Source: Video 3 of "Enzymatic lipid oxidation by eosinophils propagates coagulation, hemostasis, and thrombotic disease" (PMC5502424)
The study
The authors ask whether eosinophils, a type of white blood cell, play a part in clotting after vessel injury. They compare wild-type mice with ΔdblGATA1 mice, which lack eosinophils, in models of thrombosis and bleeding.

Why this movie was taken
It is one of four videos (Videos 1-4) from the arterial injury experiment. Isolated mouse platelets were labelled with a green fluorescent dye (5-carboxyfluorescein diacetate succinimidyl ester) and injected into the jugular vein of an anaesthetised mouse. Filter paper soaked in 10% ferric chloride was laid on the exposed carotid artery for 3 min and removed, and the vessel was then filmed by wide-field fluorescence microscopy (20× water immersion objective). Green shows labelled platelets; eosinophils and fibrin are not labelled. The caption does not say whether this mouse is wild-type or ΔdblGATA1, nor how long after injury it was filmed. There is one panel and 50 frames; the frame interval is not given. Scale bar 200 µm.

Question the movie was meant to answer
How do labelled platelets behave at the injured site over time, and does this differ between mice with and without eosinophils?

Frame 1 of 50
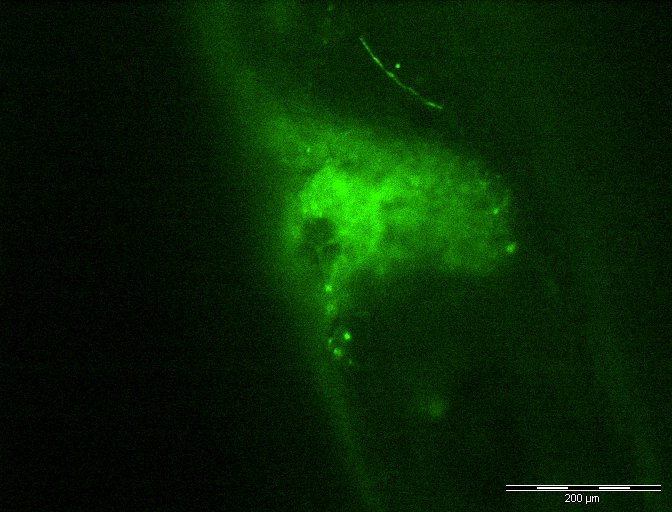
The carotid artery is responding to chemical injury by building a platelet-rich thrombus, and that response is already well advanced when filming starts. An intact endothelium normally keeps platelets quiescent with nitric oxide, prostacyclin and surface anticoagulants. In other work, ferric chloride damages this lining and the blood cells against it. Platelets are then captured, partly through von Willebrand factor, and activated by collagen where it is exposed, by ADP and by thromboxane. They bind each other through integrin αIIbβ3 and fibrinogen, while tissue factor drives thrombin and fibrin formation. Activated platelets and eosinophils might reinforce this process, which is what comparing mice with and without eosinophils tests.

Here, labelled platelets have gathered into a mass about 300 µm across that seems to span much of the lumen between the faintly outlined walls. They are densest near one wall, probably where the aggregate is thickest or most tightly packed, beside a platelet-poor gap that could be a flow channel or a pocket of unlabelled cells and fibrin. Small clusters trail along that wall, perhaps separate adhesion sites or shed fragments. Unlabelled host platelets probably contribute too, so the signal only samples the clot. One frame cannot show whether blood still flows, or the mouse's genotype.

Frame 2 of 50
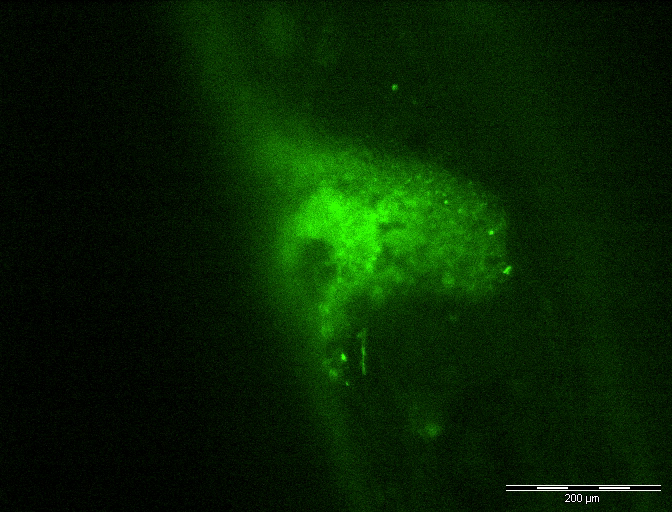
Blood is probably still moving past a thrombus that holds firmly to the vessel wall. A long curved streak on one side of the mass has vanished, and a shorter one has appeared near the wall on the other side, beside the trailing clusters. Each is best read as a labelled platelet or small aggregate carried along during the exposure. This favours at least some residual flow, although single streaks give neither direction nor speed.

The trailing clusters keep their positions relative to the main mass, so they are adherent deposits rather than fragments in transit, probably held by integrins at separate sites of wall damage. The platelet-poor gap also persists, but no streak crosses it to show that it carries flow.

The thrombus has not clearly grown. The mass, clusters and isolated spots all shifted together by about 30 µm, as breathing or pulsation would cause, and the platelets' sharper graininess probably reflects refocusing rather than new recruitment.

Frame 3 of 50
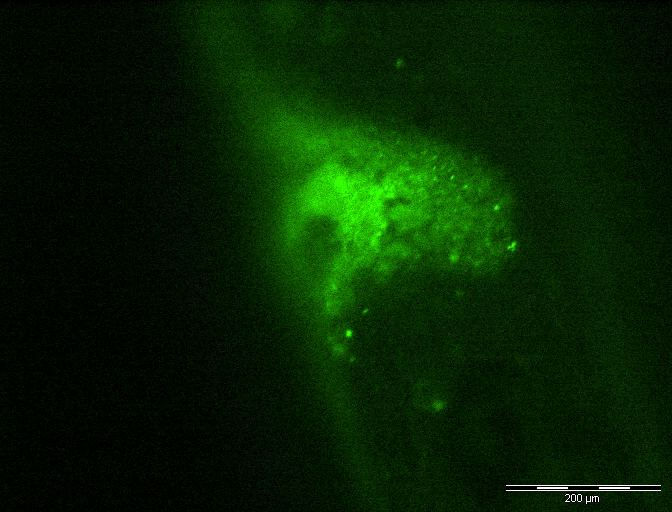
The thrombus stays anchored and has not measurably grown. The dense core, the platelet-poor gap and the trailing clusters keep their arrangement, and all shift about 30 µm together with isolated spots, so the vessel moved rather than the clot.

Beside the trailing clusters, the long streak is gone. A short speck lies about where its upper end would be after that shift, but a faint smudge already marked that place beside the streak one frame earlier. The speck is therefore probably a separate, bound platelet, and the streak is still best read as a platelet or small aggregate carried past in residual flow.

Several labelled platelets along the mass's outer shoulder now stand out as short, roughly parallel dashes. The brighter ones match dots seen one frame earlier and keep their places within the mass, so they are probably adherent platelets smeared as the vessel swung back, not platelets rolling over the surface. Their spacing could reflect the less compact shell that other thrombi often have, though patchy labelling would look the same.

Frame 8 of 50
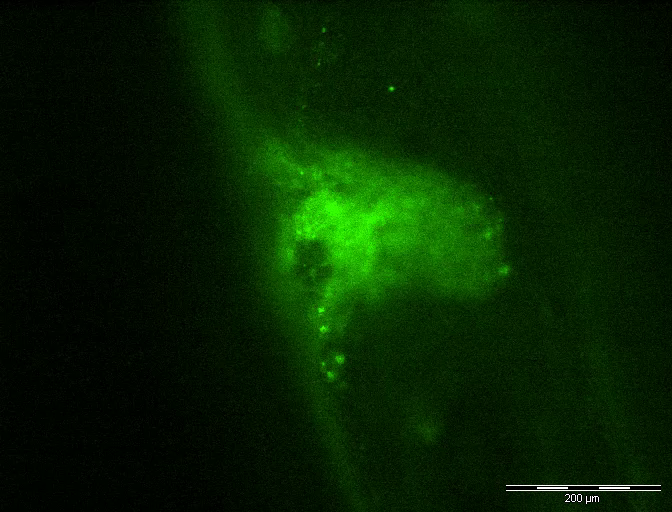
The thrombus remains stably anchored, with no clear growth or loss. The core, notch and trailing deposits keep their layout. In the current frame the outer shoulder blurs while platelets near the wall sharpen, so the mass's changed texture mainly reflects a different depth in focus, along with vessel motion.

That depth shows small labelled spots inside the platelet-poor gap. It is therefore probably a recess or loosely populated pocket, perhaps holding unlabelled blood cells or fibrin, and less likely a clear flow channel. The trailing deposits resolve into separate small aggregates along the wall.

Brief streaks come and go in the lumen beyond the shoulder, and one elongated body appears beside the shoulder for a single frame, supporting residual flow with little visible capture. The dotted line now there could be passing or wall-bound platelets.

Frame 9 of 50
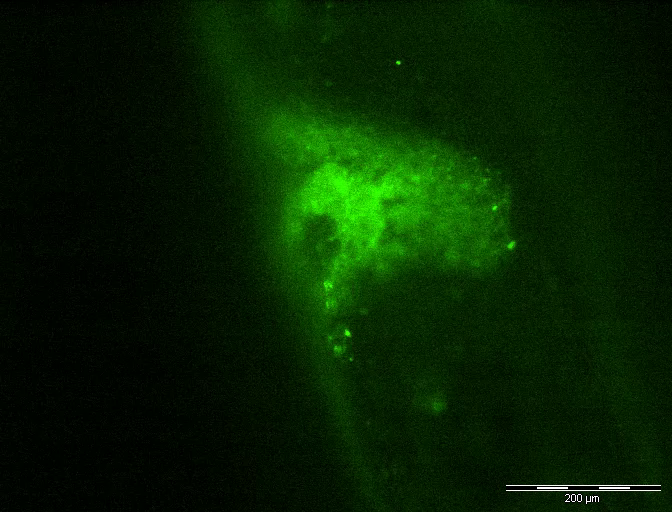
The thrombus is holding its structure, with platelets and small aggregates kept in place while the whole vessel moves about 35 µm. The core, pocket, trailing deposits, shoulder platelets and isolated speck all shift together, and the outer edge gains or loses nothing clear. This rigid behaviour fits platelets already bound to the wall and each other, probably through integrin-fibrinogen links and perhaps fibrin, which is unlabelled here.

With the outer shoulder sharper again, the mass looks patchy: a dense core meets a looser, grainy region across a small cleft that was already faintly present. This may reflect tighter packing near the injured wall, though thickness or a patchy mix of labelled and host platelets could look the same. The spots in the pocket have faded as focus changed, so they need not have left.

Faint remnants of the upstream-or-downstream dotted line moved with the vessel, which favours wall-bound platelets over passing ones. No clear streak appears, so this interval adds no evidence for flow.

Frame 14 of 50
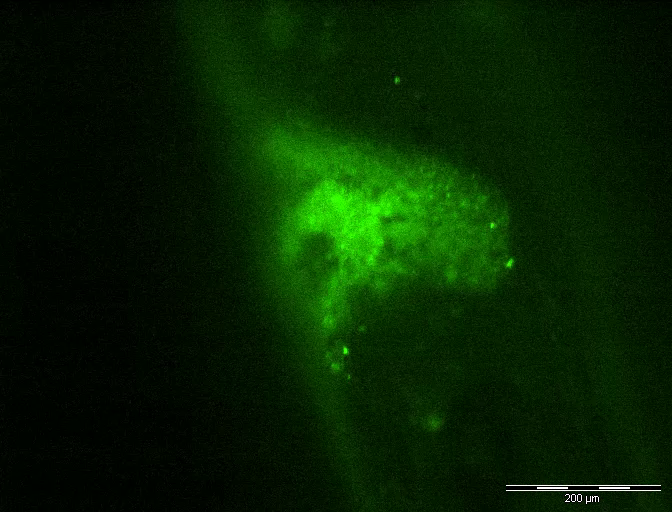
Some blood probably still moves around the thrombus, but the platelets carried in it leave no lasting deposit. A long, wavy streak crosses the lumen beyond the shoulder in one frame, passing over or beside the isolated speck, and is gone in the next. Much fainter streaks, and one blurred spot, come and go on the other side of the mass. The wavy path could be a platelet or small aggregate following slow, disturbed flow near an obstruction. It could also be a flexible strand briefly tethered at the speck, or a track distorted by vessel motion. Flow direction and speed remain unknown.

The bound platelets hold their positions. The isolated speck, the bright rim aggregates, the core and the trailing deposits all shift about 25 µm together. This is the third such swing, after frames 2 and 8, with the vessel nearly at rest in between, so it is probably the mouse's breathing moving the artery. If so, only about two breaths have passed, and the lack of visible growth or shedding covers a short time. Shoulder platelets sharpen, fade and sharpen again as focus varies, which argues against repeated capture and loss.

This fits a cohesive aggregate with little net recruitment of labelled platelets so far, though unlabelled ones could still be joining.

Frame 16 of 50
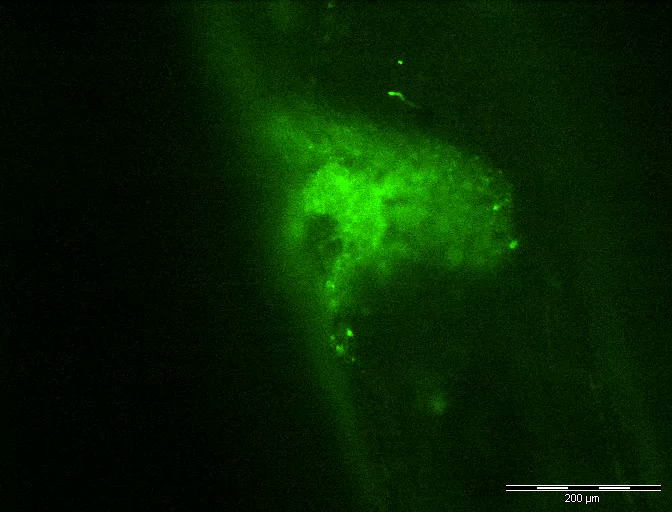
The thrombus still holds as one body while labelled platelets move in the blood beside it without joining it. A curved track about 40 µm long appears in the current frame, in the lumen between the outer shoulder and the isolated speck. The bound platelets stay round in that same frame, so vessel motion did not bend the track. It is also clear of the speck, so a strand tethered there is unlikely this time. It is probably a platelet or small aggregate turning in slow, disturbed flow. The bright end could mark where it slowed, or simply came into focus, so direction remains open.

The core, rim aggregates, trailing deposits and speck shift about 25 µm together, with no visible growth or loss. A blurred spot in the lumen beyond the trailing deposits shifts with them, so it is probably a bound cluster at another depth. As focus returns to the wall side, faint labelled material reappears in the pocket, supporting a loosely populated recess.

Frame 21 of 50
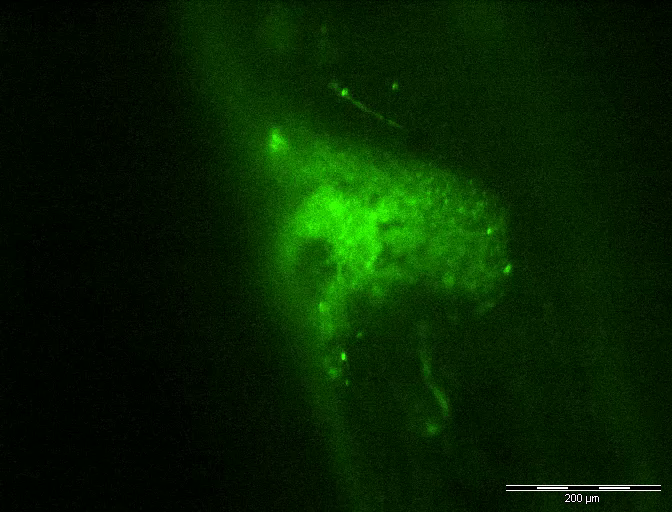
Labelled platelets are now reaching the exposed side of the thrombus, and some linger there. In the lumen, a bright speck appears one frame after the curved track, about 45 µm beyond that track's bright end, so the tracked body has probably slowed almost to a stop. It stays visible for five frames, creeping about 16 µm away from the thrombus and toward the near wall. It may be slipping on a few weak bonds or drifting in nearly still blood. Passing platelets can therefore linger, at least briefly.

A long track then runs along the shoulder, and one frame later two aggregates lie there. The smaller is gone in the next frame. The brighter moves toward the near wall, about 24 µm and then about 47 µm relative to the bound platelets, ending blurred at the wall-side corner. Because it speeds up rather than slowing, an eddy beside the obstruction is a likelier carrier than strengthening adhesion. Disturbed flow with eddies is known around other thrombi (PMC6763557). Whether the aggregate settles is unresolved.

Long streaks pass on both sides of the mass, including one near the far wall, supporting residual flow. The core, rim aggregates and trailing deposits otherwise shift together, so the established thrombus shows no clear growth or loss.

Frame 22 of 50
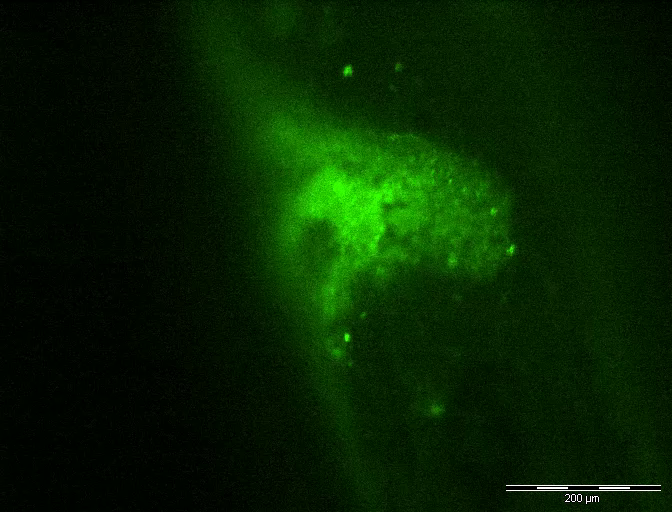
The mobile clump probably did not settle: at the wall-side corner where it blurred one frame ago, the thrombus now shows only a diffuse glow. It most likely detached or kept moving, as expected if weak, short-lived bonds or a slow eddy had carried it there. It may instead have dropped out of focus, since platelets in the strip below the pocket also blurred.

Labelled platelets still travel close to the surface. The two lumen streaks are gone, and a thin, curved track about 50 µm long now follows the outer shoulder, probably a platelet or small aggregate skimming the thrombus.

Both lumen specks persist. The first follows the vessel's shift of about 25 µm, so it is bound, while the second creeps a further 3 µm or so in its earlier direction and is not firmly fixed. The blurred spot beyond the trailing deposits also stays after the streak that ended near it vanished, so the two were probably separate. The core, cleft and rim aggregates are otherwise unchanged, so transport beside the thrombus continues without visible net growth.

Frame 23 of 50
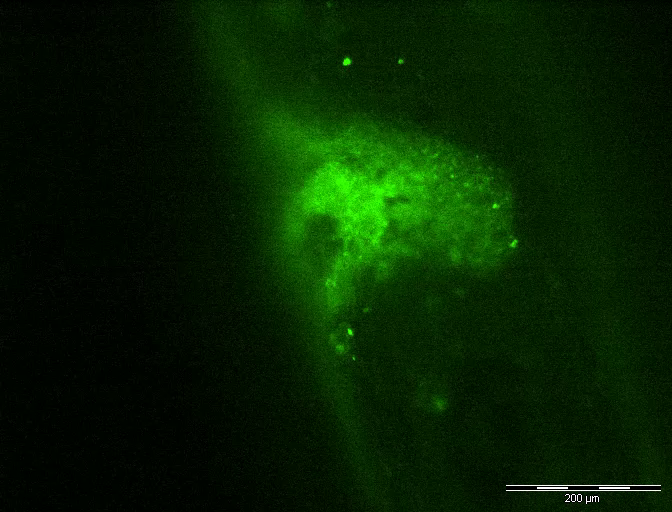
The mobile clump has most likely left the wall-side corner rather than settled there. The bound platelets in the strip below the pocket have come back into focus, yet only the same diffuse glow remains where the clump blurred. Loss of focus is now a weaker explanation, although the corner may lie at a different depth.

The curved track along the outer shoulder has also vanished without leaving an added aggregate, as expected for a platelet or small cluster skimming past. No new streak replaces it, so this interval adds no direct evidence for flow.

The core, cleft, rim aggregates, trailing deposits and first lumen speck shift about 10 µm together, and the thrombus edge neither advances nor retreats. The brighter, second lumen speck departs from that shift by about 7 µm, again away from the thrombus and toward the near wall. A steady drift in one direction suits slipping bonds or nearly still blood better than swinging on a fixed tether. In the sharpened strip, a small ring of labelled platelets stands out where a blurred spot already lay. It could surround an unlabelled cell, but it is not new recruitment.

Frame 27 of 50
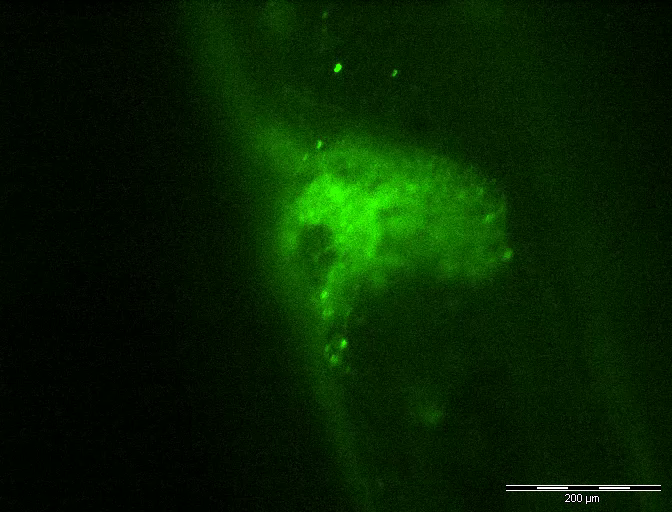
Labelled platelet aggregates are still being delivered to the thrombus surface, and one now seems to be slowing near the wall. Two short tracks first appear in the lumen beyond the outer shoulder. In the next frame they are gone, and a compact aggregate lies at the shoulder above the dense core. Relative to the core, it moves about 20 µm toward the near wall, then about 8 µm by the current frame, now mostly inward toward the core. Slow flow or brief adhesive bonds could carry it, and added integrin bonds could be slowing it. It may be one of the tracked bodies, but the link is unproven. The faint spot beside it is probably an older, bound platelet, because the same place shows a spot whenever the wall side comes into focus. The earlier clump drifted the same way at first, so this surface path may be recurrent.

The core, cleft, rim aggregates and first lumen speck shift about 20 µm together without clear growth. The brighter lumen speck drifts another 8 µm or so away from the thrombus, in the direction it has held since it appeared. The shoulder's smoother texture reflects defocus, not platelet loss.

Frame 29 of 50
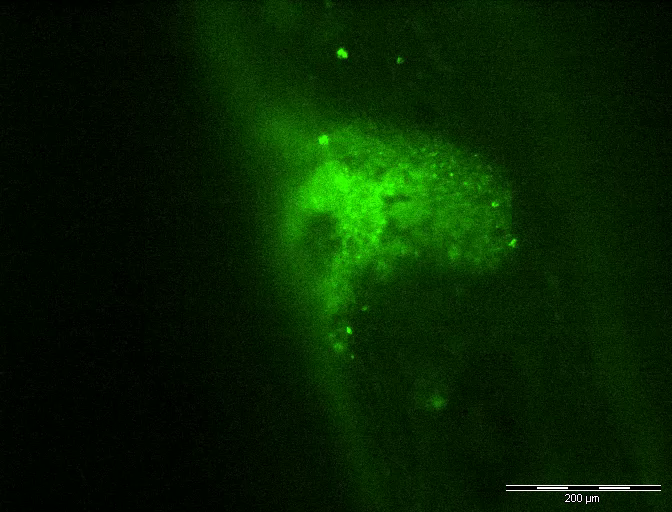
The recently delivered aggregate is still on the thrombus surface and is coming closer to arrest. Relative to the bound platelets, it moves about 6 µm and then about 3 µm in successive frames, now inward toward the dense core rather than toward the near wall. This slowing fits bonds that slip and re-form while more of them accumulate, or local deformation of a loose outer shell, more than free transport in blood. In other thrombi, short-lived von Willebrand factor bonds support stop-and-go movement before integrins hold (PMC6763557). It looks larger and rounder partly because focus has moved. Its faint neighbour, a fixed spot seen only when the wall side is sharp, fades for the same reason and need not have joined it.

Beyond the trailing deposits, a thin track about 85 µm long appears for a single frame, so labelled platelets probably still move on that side of the clot. The small spot then visible beside those deposits is a bound one returning to focus, since it was there in earlier frames.

The core, rim aggregates, ring and first lumen speck shift about 17 µm together, while the brighter speck drifts about 3 µm further away. The shoulder's renewed graininess, as the wall-side strip blurs, supports a focus change, so the established thrombus shows no clear net growth.

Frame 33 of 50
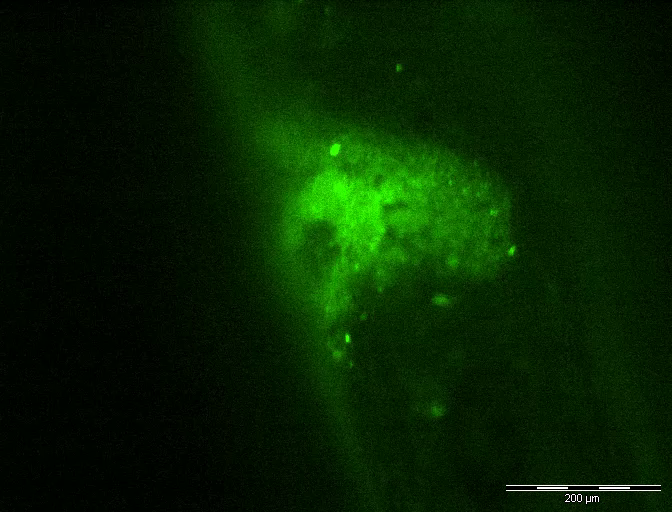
Platelets loosely attached around the thrombus are still turning over, while the thrombus itself holds. The brighter lumen speck disappears after the first interval and stays absent for three frames, although its smaller neighbour remains visible and moves with the vessel. By then it had drifted about 40 µm in one direction, away from the thrombus, so it most likely came free and was carried off.

The shoulder aggregate does not simply keep creeping inward. In one frame it jumps about 13 µm along the shoulder, away from the near wall, and looks small and crisp. In the next two frames it is bright and compact and settles to within a few micrometres. It probably slipped and re-anchored while focus changed, though another clump may have replaced it. A second small speck nearer the wall-side corner is the fixed spot that shows whenever the wall side is sharp.

On the other side, blurred clumps appear beyond the trailing deposits, followed by an elongated body beneath the mass. These are probably mobile aggregates, but their source and direction are unresolved. The small spot beside the deposits fades and returns with focus and shifts with them, so it is probably bound. Core, cleft and rim show no net growth.

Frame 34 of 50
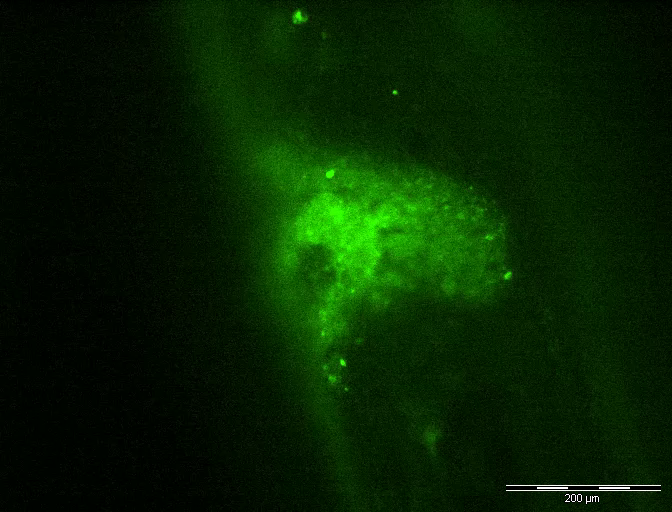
The aggregate at the shoulder now seems firmly held, since it follows the vessel's shift of about 33 µm to within roughly 2 µm of the dense core. Earlier arrivals slid or crept, so its bonds have probably multiplied, perhaps as more integrins engage fibrinogen. It looks smaller and crisper, but so do the wall-side platelets, so better focus is likelier than contraction.

The elongated body beneath the mass is gone and leaves no new deposit at the adjacent edge, as expected for an aggregate in transit. The blurred clump beyond the trailing deposits stays within a few micrometres of its expected place and has gained a faint tail; it is probably tethered.

A cluster about 20 µm across now lies in the lumen well beyond the shoulder. The vessel's swing brought this site into view, but the same site was exposed and empty in the swings at frames 21 and 28. The cluster therefore probably arrived since then, by delivery in blood or release from nearby. Whether it is attached is unresolved. The core, cleft, rim and remaining lumen speck show no net growth.

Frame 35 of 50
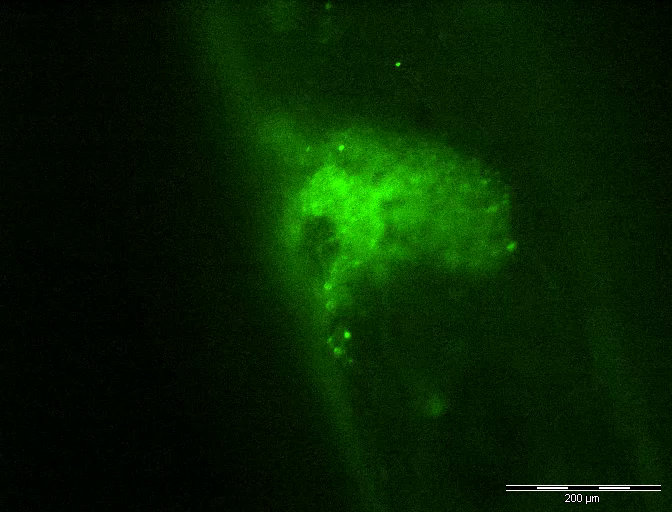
The shoulder aggregate is still mobile, so I was wrong to call it firmly held. The dense core, rim aggregates, trailing deposits and lumen speck all follow the vessel's shift of nearly 40 µm, but this aggregate also moves about 10 µm away from the near wall, along the thrombus surface. Its bonds are probably slipping and re-forming, or it sits on a loose, flexible patch of the shell. Earlier clumps drifted toward the near wall, so local forces there seem to vary or reverse. It looks smaller, but the trailing platelets have also become rounder and crisper, so focus and less motion smear could explain this without shedding. The small spot toward the wall-side corner is clearer for the same reason; it is a bound platelet or aggregate that shows there whenever the wall side is sharp.

The blurred clump beyond the trailing deposits moves with the vessel and loses its tail, supporting attachment. The site of the lumen cluster has left view with the vessel's shift, which says nothing about release. The established thrombus shows no net growth or loss.

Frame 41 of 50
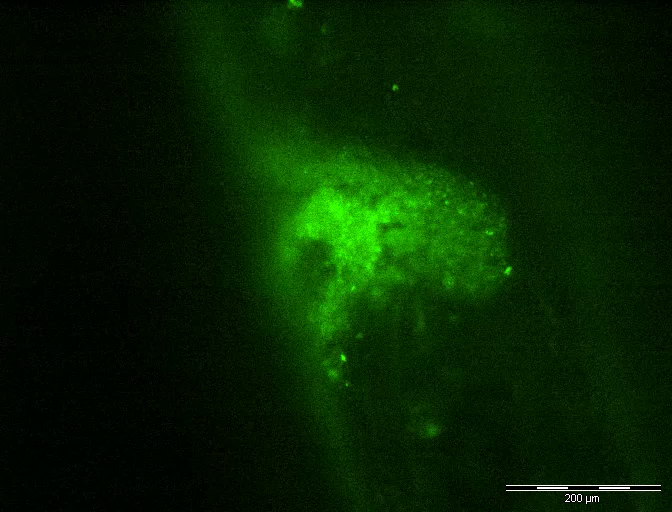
The thrombus has probably lost the mobile aggregate from its shoulder, showing again that its surface holds late arrivals only weakly. That aggregate first swings back about 11 µm toward the near wall while blurring, then is absent for the next five frames. The fixed spot toward the wall-side corner reappears midway as focus returns, but the aggregate does not, so detachment is likelier than defocus. Its bonds probably failed before they multiplied, though the release itself was not caught and it may have broken up.

Labelled bodies still move in the blood: brief tracks appear on both sides of the clot, including a broad one about 65 µm long beside the lumen speck, and an elongated body shows beneath the mass. None adds clear bulk.

The core, rim, trailing deposits, lumen speck and blurred clump shift about 32 µm together. That movement brings a bright cluster into view well beyond the shoulder. It may be the one seen at frame 34, but it lies at least 13 µm from that site relative to the bound platelets, so it is loosely held or a different body, not a fixed deposit. The clearer graininess again reflects focus, not growth.

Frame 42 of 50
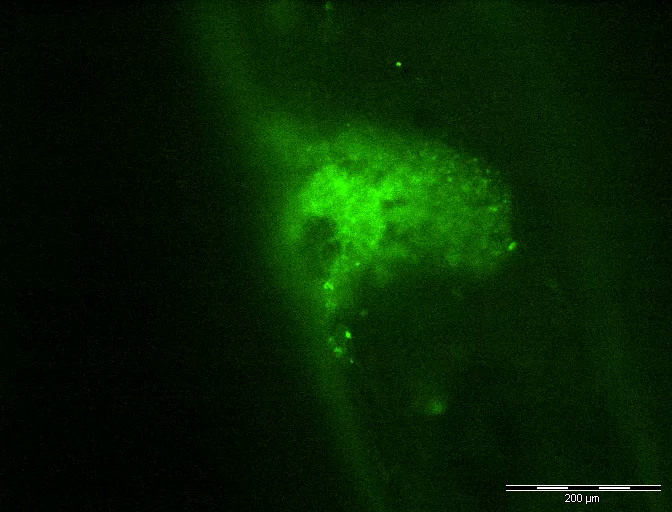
The thrombus continues to hold as one cohesive body, with no clear capture or loss of bound platelets. The dense core, cleft, rim aggregates, trailing deposits, lumen speck and blurred clump all shift about 31 µm together, matching to within a few micrometres, so the vessel carried them. This weighs against sliding at any of these sites and is consistent with well-established integrin bonds, perhaps reinforced by unlabelled fibrin.

The bright ring-like cluster in the strip below the pocket is probably the one seen earlier, not new recruitment: it lies where a diffuse glow should have moved, and sharpens as the outer shoulder platelets blur.

The faint elongated body beneath the mass has gone, leaving no deposit at the adjacent edge. It was probably a platelet aggregate in transit, although it was dim enough that defocus could have hidden it. No new streak appears, so evidence for residual flow is weak here. The shoulder aggregate has not returned.

